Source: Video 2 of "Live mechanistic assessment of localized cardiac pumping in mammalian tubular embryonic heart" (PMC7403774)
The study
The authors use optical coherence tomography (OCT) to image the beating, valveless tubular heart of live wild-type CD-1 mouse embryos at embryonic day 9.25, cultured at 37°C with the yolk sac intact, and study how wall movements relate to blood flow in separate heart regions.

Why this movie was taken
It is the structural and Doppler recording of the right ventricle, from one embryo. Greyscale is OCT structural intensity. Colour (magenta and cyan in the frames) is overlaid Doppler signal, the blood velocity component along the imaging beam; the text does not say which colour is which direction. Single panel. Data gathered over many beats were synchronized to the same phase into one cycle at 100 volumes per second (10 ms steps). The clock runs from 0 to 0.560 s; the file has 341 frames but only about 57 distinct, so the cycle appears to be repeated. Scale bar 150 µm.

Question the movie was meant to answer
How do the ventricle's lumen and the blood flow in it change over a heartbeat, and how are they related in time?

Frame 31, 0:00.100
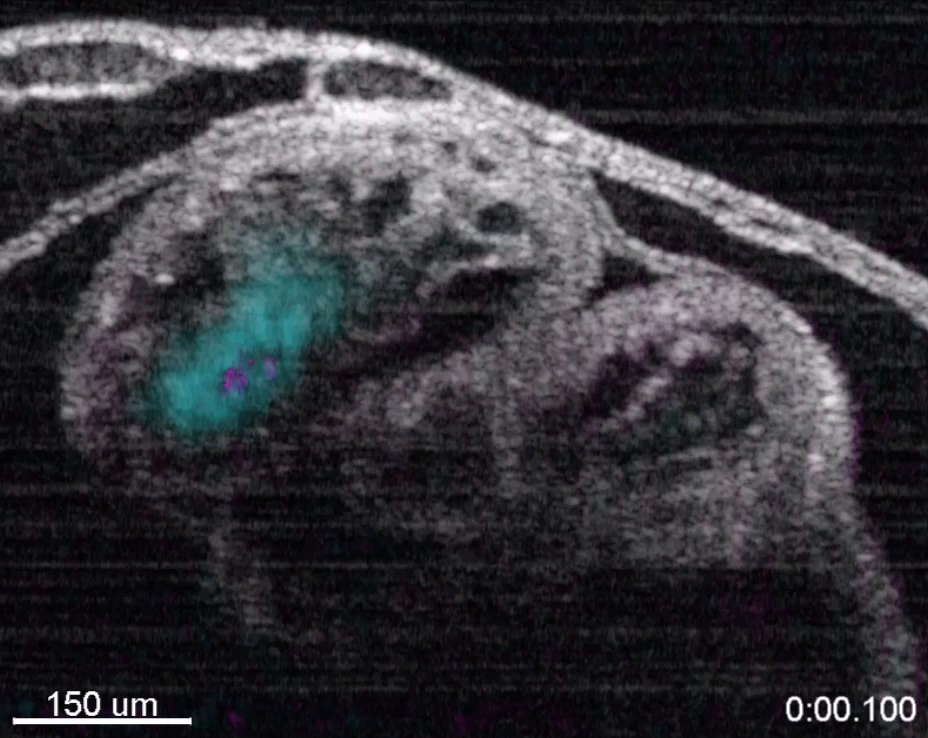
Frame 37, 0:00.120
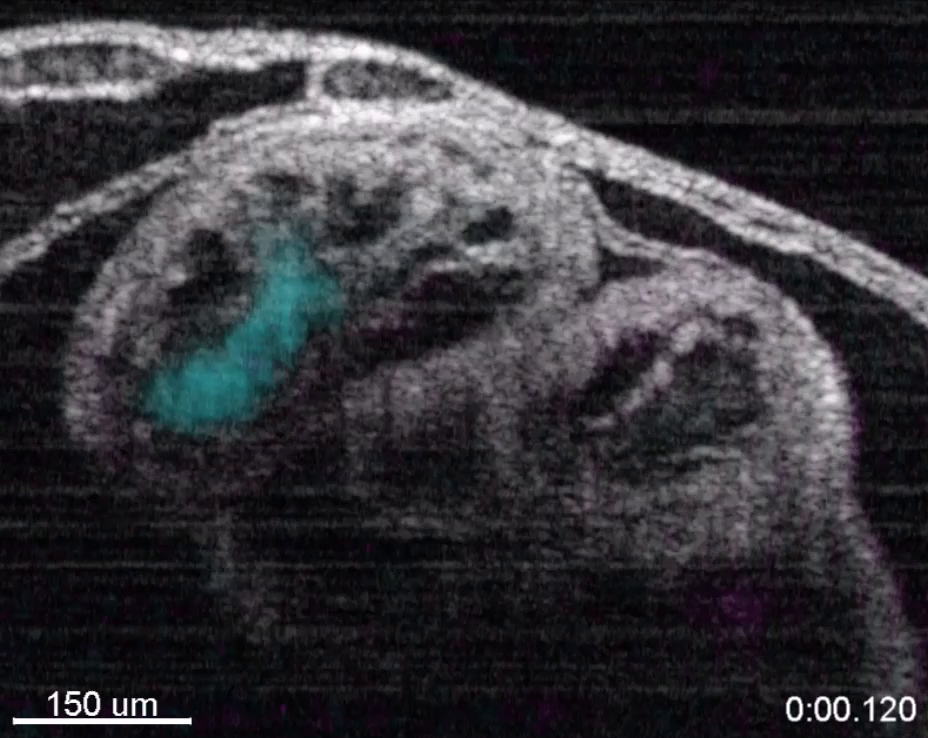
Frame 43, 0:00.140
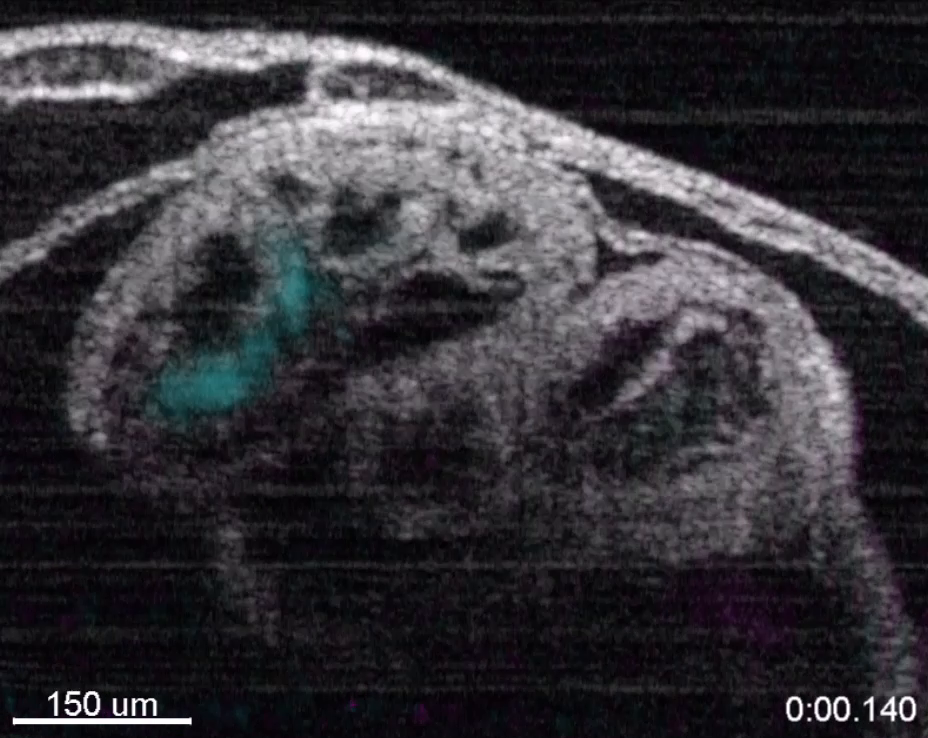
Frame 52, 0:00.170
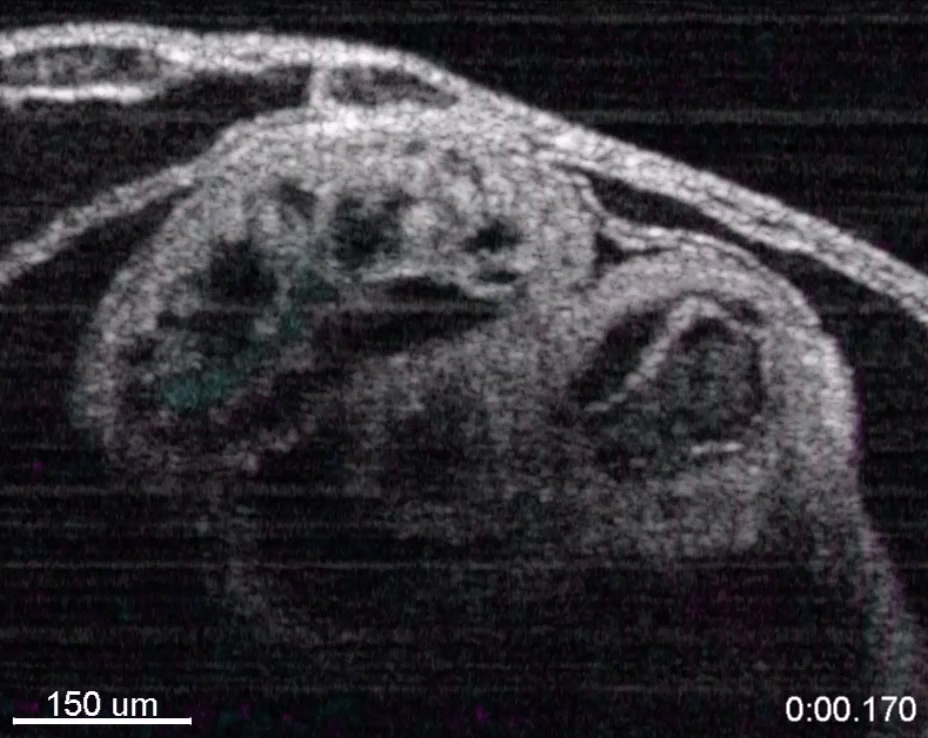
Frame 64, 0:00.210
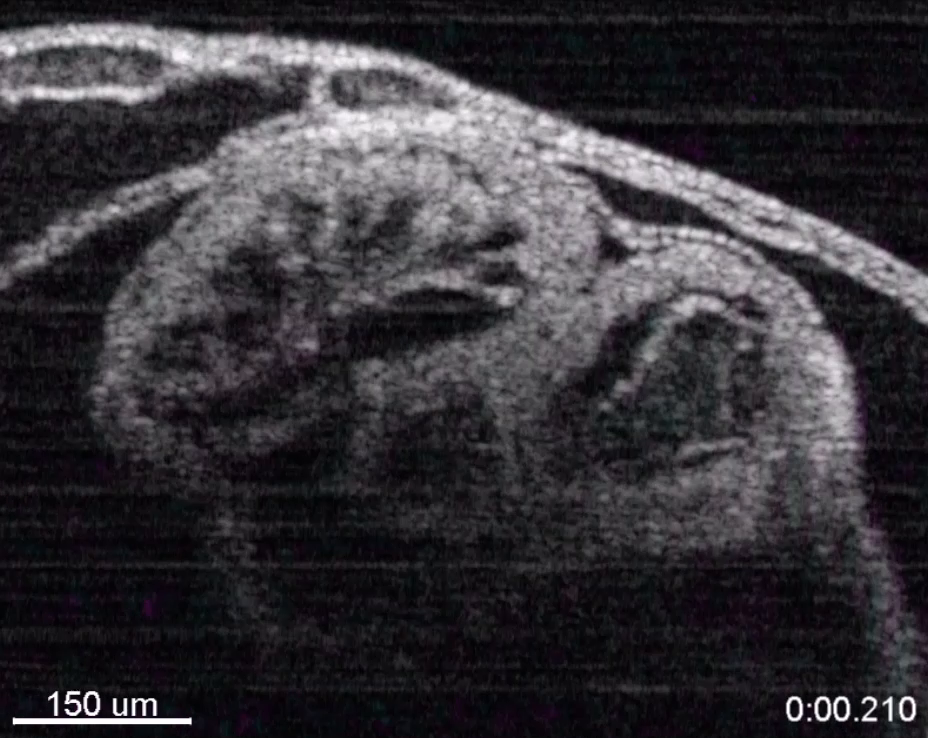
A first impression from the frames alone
A deep phase-locked flow pulse, opposite in sign to the ventricle's jet, appears beneath the neighbouring segment. Seen: a compact Doppler patch with no clear tissue structure appears faintly at about 0.100 s, is clear at 0.110 to 0.160 s, and fades by about 0.190 to 0.210 s. It is absent at 0.000 to 0.080 s and from about 0.220 s onward. It rises after the jet starts, outlasts it slightly, and stays in one place. The notes do not mention it. Inference: blood may be moving in a deeper vessel or heart segment that is too shadowed for structural contrast. It could be inflow through the atrioventricular canal refilling the relaxing neighbour, since the sign probably means motion toward the surface, or a systolic pulse in an artery or the outflow path. Either would show what the rest of the circuit does during the jet. Alternatives are aliased fast flow, tissue motion, or a multiple-scattering artefact below moving blood.

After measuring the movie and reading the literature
A late, hidden blood pulse behind the heartbeat
In a movie of one living mouse embryo's heart, a small signal of moving blood deep below the chamber next to the right ventricle surges toward the surface about 33 milliseconds after the ventricle's jet starts; it may be an artery or vein, but no vessel wall can be seen.

What cannot be told from this movie comes first: which vessel or chamber carries the signal. That needs the original volume, a tilted embryo and more animals; here there is one plane of one embryo.

What is seen is firm. While the right ventricle drives blood downward, a patch about 85 by 70 um lights up deep below the neighbouring chamber, where the OCT image is almost black. It rises 13 colour units; 32 of 32 control discs stay at or below 2.2. By the paper's colour bar it moves toward the surface. It half-rises at 101 ms and half-falls at 200 ms, against 67 and 134 ms for the jet. Within this movie the rise lag is 33 ms (30-36) and the fall lag 68 ms (62-75). It is silent in late filling.

It is probably not an echo of the moving wall above, though that rival is not dead: the patch follows the wall's motion closely if shifted by 30 ms (r=0.92, slightly above the jet's 0.87). Against it, the tissue between is nearly colourless, the correlation is only 0.70 unshifted, and the two are offset sideways. Aliasing is unlikely.

Is it an artery or inflow? Direction, delay and late fall together are matched in 1 of 3 other movies. In the whole-heart movie 3 of 3 blobs outside the heart tube lag the right-ventricular jet by 30-38 ms, one of them upward. In the outflow movie a deep vessel hardly lags, though its reference is the outflow tract; in the left-ventricle movie the deep patch is downward and inside a chamber. Inflow into the neighbour would be upward too, and its wall is moving out; but published left-ventricular flow has two humps and the patch has one. Venous or atrial filling stays open: the whole-heart movie has an upward patch in the sinus venosus/atrial region during ejection, but it leads the jet by about 64 ms instead of lagging. An arterial pulse is therefore the leading reading at about 42%, not an established one.

The source paper does not report the signal. All eleven figures were opened; Fig. 3 shows this plane without a visible patch, and Figs 4-5 plot only the ventricle. The nearest paper opened, PMC7712379, describes Doppler OCT profiles of the mouse dorsal aorta and 4D flow in inflow chambers. Pulsatile arterial flow at this age is known. What is left is one delay, in one embryo, of an unnamed flow: probably ordinary circulation caught by chance.

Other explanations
1) Atrial filling or venous return during ventricular contraction (about 30%). For: place; an upward patch in SD001's sinus venosus/atrial region half-rises at 403, peaks at 480 and half-falls at 544 ms, overlapping RV ejection at 467-559. Against: it leads the RV jet by about 64 ms and ends before it; the patch lags. Downward sinus venosus flow there is long (about 330 ms) and weak (peak 3.1).
2) Atrioventricular inflow to the relaxing neighbour (about 15%). For: upward is LV inflow; the outer wall moves out at about 20-150 ms; SD003 has a brief early inflow pulse. Against: published LV flow has two humps, near 0.06 and 0.39-0.42 s (Fig. 8), and the patch has one; SD001 inflow half-rises 189 ms after the RV jet and lasts; no colour joins patch and cavity.
3) Bulk motion or multiple scattering below the rising wall (about 11%). For: same sign and r=0.92 with roof motion at 30 ms, slightly better than the jet's 0.87 at 40 ms. Against: r=0.70 at zero lag; lateral footprints differ (roof x about 600-770, patch about 680-800); depth gap.
4) Aliasing (about 2%): 0% cyan pixels, no wrap ring.
5) Mirror or leak of the RV jet (<1%): about 500 px away laterally, different timing.

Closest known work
Nearest opened: PMC7712379, OCT review by the same laboratory: Doppler OCT flow-versus-time profiles in mouse dorsal aorta and yolk sac vessels, and 4D flow at E9.0 in sinus venosus, vitelline vein, atrium and ventricle. Same: method and pulsatile vessel and chamber flow. Left as new: only the delay of an unidentified deep patch behind the RV jet (rise 33, fall 68 ms), in one embryo.
PMC4227466 (opened by keyword): vitelline artery flow in mouse from E8.5, end-diastolic flow only at E18.5. Same: silent diastole in an early artery. Differs: ultrasound, no ventricular reference in the passages read.
PMC9409458 (opened by keyword): review with E9.25 LV filling by OCT; no deep pulse in the passages read.
PMC5709407 (opened by keyword): E16.5 umbilical artery systolic, vein near-continuous; much later stage.
The primary 2016 4D Doppler paper cited in these was not opened, so the delay may already be in print.

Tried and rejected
Noise: rejected against 32 control discs. Vertical streak below moving tissue: rejected as the sole cause by depth gap, lag and lateral footprint, but correlation with roof motion remains high. Aliasing and mirror: rejected. Second cycle as replication: not used. '3 of 3 movies' as replication: withdrawn, because the full match is 1 of 3. Atrioventricular and venous inflow: weakened, not excluded. Mean Doppler of the jet disc was distorted by lumen narrowing and wrap, so jet area was used for timing. SD001 and SD003 regions were first chosen by eye; a whole-frame blob search was then run. A check failed on an import. Literature searches found no report of this delay, but cover only open papers' titles and abstracts.

